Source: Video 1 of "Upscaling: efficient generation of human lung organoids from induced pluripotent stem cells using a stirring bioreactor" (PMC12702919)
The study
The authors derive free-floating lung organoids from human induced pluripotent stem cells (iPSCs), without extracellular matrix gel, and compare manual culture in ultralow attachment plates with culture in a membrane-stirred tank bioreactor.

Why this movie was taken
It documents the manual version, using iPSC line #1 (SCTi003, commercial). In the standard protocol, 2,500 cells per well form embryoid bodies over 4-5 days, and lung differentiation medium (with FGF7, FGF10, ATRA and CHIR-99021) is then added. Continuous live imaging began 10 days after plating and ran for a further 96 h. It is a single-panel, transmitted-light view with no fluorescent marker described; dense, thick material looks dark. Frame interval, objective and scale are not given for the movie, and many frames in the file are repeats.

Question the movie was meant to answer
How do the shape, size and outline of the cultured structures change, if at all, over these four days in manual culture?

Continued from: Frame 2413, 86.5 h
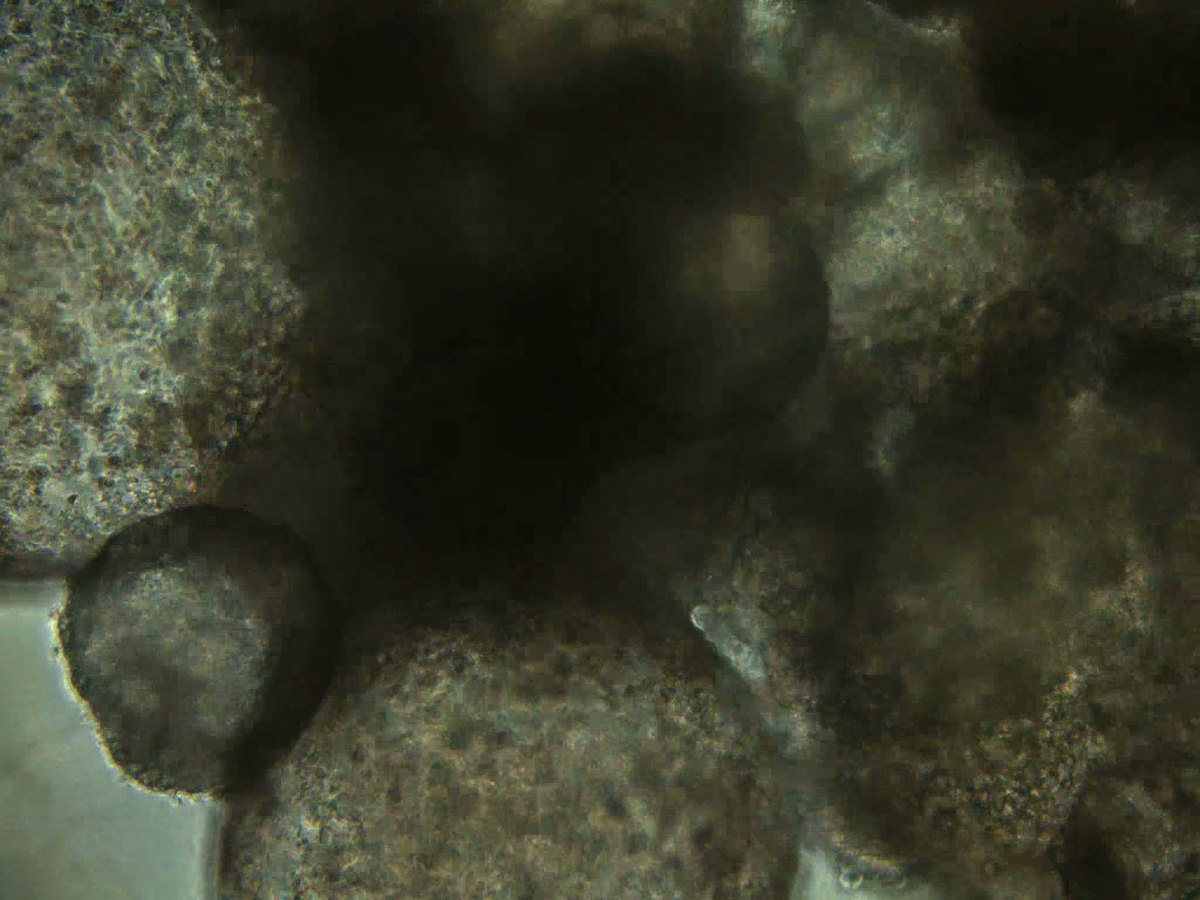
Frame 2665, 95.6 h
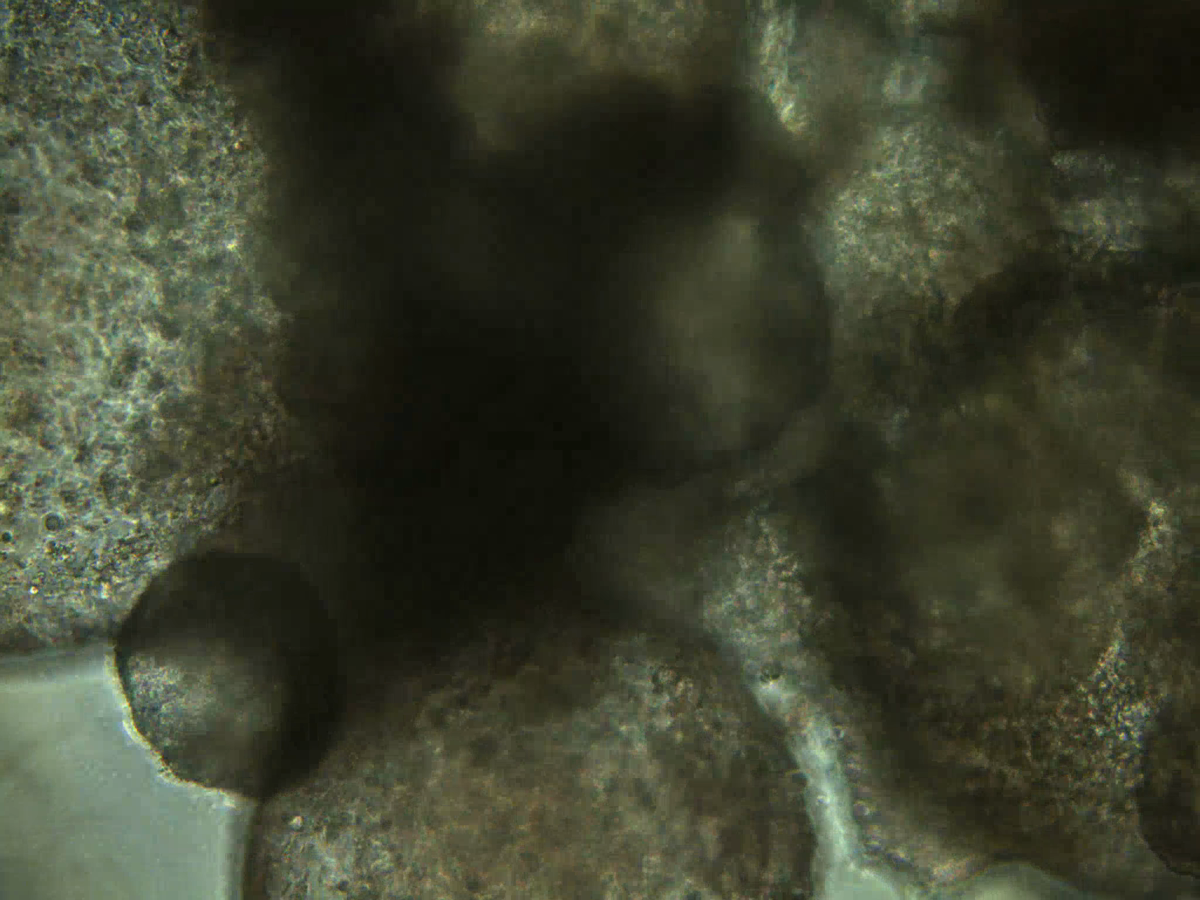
The dense lobe completes a second swelling-and-deflation cycle, strengthening the case for a fluid-filled cyst. Its pale, granular interior broadens behind a thinner dark rim and it stays full until about 93.1 h. It then shrinks in two abrupt steps, at 93.1–93.6 h and at about 95.3 h, with a slight recovery between them; by 95.6 h it is roughly a sixth narrower and half dark, with a granular patch left near the free edge. The dome and extension hardly move during either step, so a roll of the whole mass is unlikely. Partial leaks that reseal would explain the pattern, and stopping short of the first collapse suggests that less fluid escaped. The large dome lies close beside it, so local tucking may still hide part of the lobe.

The middle lobe's pale interior enlarges, consistent with continued filling. Between extension and neighbour, medium reopens as a widening channel after about 91 h, so the tightening seen at 86.5 h was reversible.

Over four days, the organoids kept a lobed form while swelling, deflating and rolling; their close contacts never clearly became fusion.

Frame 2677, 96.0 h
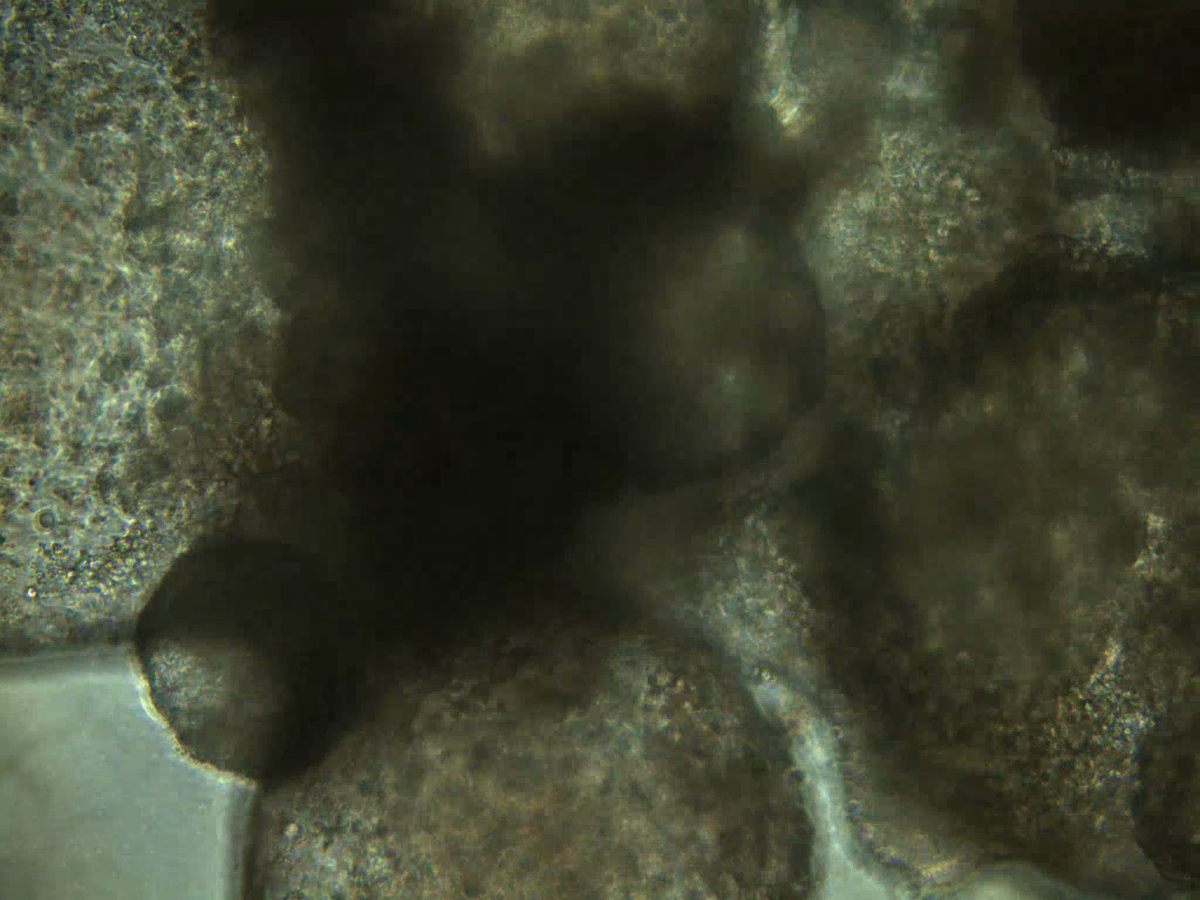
The main organoid hitches slightly within minutes and then settles, so this is probably a small passive roll or slip rather than another step of deflation. The dense lobe slides inward and toward the large dome, and most of the movement is over by 95.7 h. Its free wall retreats, but its opposite edge advances by a similar amount, leaving its size almost unchanged. The remaining pale granular patch narrows in the same jump, which a changed viewing angle through the curved wall would explain, although some further fluid loss cannot be excluded.

The large dome barely shifts, so the movement is confined to part of the mass, perhaps as one contact slips. The middle lobe's pale interior dims at the same time, with a sharper lower rim and a small bright speck. Tilt or a slight focal change is likelier than emptying, because its outline hardly shrinks. The channel between extension and neighbour stays open, with no sign of fusion as the movie ends.

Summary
Human iPSC-derived lung organoids hold together by cell adhesion and are probably shaped by epithelium that encloses lumens and moves fluid into them. At 0 h the main organoid is already lobed, with a dome, a tapering extension and a granular bud. By 18 h a rounded lobe has bulged over the bud, and by 25.8 h pale, rounded compartments are emerging, one of them a circular lobe within the core. The dome and extension enlarge on balance through 96 h. Smaller compartments are less stable: the one facing the neighbour deflates at about 39.5–40.7 h and probably partly refills by 51.4 h. The dense lobe swells until 69.1 h, collapses in steps by 70.0 h, regrows from about 74 h and is pale and full by 91 h, then shrinks again in two steps between 93.1 and 95.4 h. Fluid filling and leakage explain this best, though no tear is visible. Abrupt turns at 5.0, 9.7, 44.6 and 54.8 h, and a slower one after 57.9 h, are probably passive rolling. Neighbours touch without clearly fusing.

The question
The movie answers this partly. Shape changes clearly: a dark, lobed mass with a knobbly, tapering extension at 0.0 h becomes a cluster of rounded, cyst-like lobes by 25.8 and 51.4 h, and remains lobed at 96.0 h. The lobes swell; no tip clearly divides into branches. Outlines become rounder and often smoother, although blebs come and go. Size increases locally. The dome's visible height roughly doubles from 0.0 to 96.0 h, by which time part of it has left the field, and the extension broadens by more than half, while the dense lobe fluctuates. Total growth cannot be measured because there is no scale, tissue leaves the field, and lobes roll and overlap. Swelling also cannot be separated from cell growth, and lung identity cannot be judged.

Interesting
1. The dense lobe fills slowly, collapses in abrupt steps, refills and partly collapses again (69.1–95.4 h). Its epithelium may secrete fluid, leak under pressure and reseal; pancreas organoids show similar inflation and sudden collapse (PMC7903752). I am fairly confident of the cycle, less so of the mechanism. Test with three-dimensional imaging, fluorescent dextran in the medium, and forskolin or chloride-channel inhibitors.

2. Compartments behave independently: the dense lobe collapses at 69.1–70.0 h while the dome and extension barely move, and the core lobe widens while the compartment beside it deflates near 40 h. This suggests separate lumens with different wall strength or leakiness. Confidence is moderate, because overlap hides connections. Injecting dye into one lobe would test whether fluid passes between lobes, and sections could compare wall thickness and tight junctions.

3. Organoids stay pressed together for long periods without clear fusion, and contact beside the extension reopens by 80.7 h and again after about 91 h. This is notable because airway organoids elsewhere fuse readily when free-floating without matrix (PMC8097322). An organized outer epithelium or basement membrane may limit merging here. Confidence is low to moderate, since overlap can hide or mimic a boundary. Pair differently labelled organoids of several ages, then stain contacts for laminin and E-cadherin.

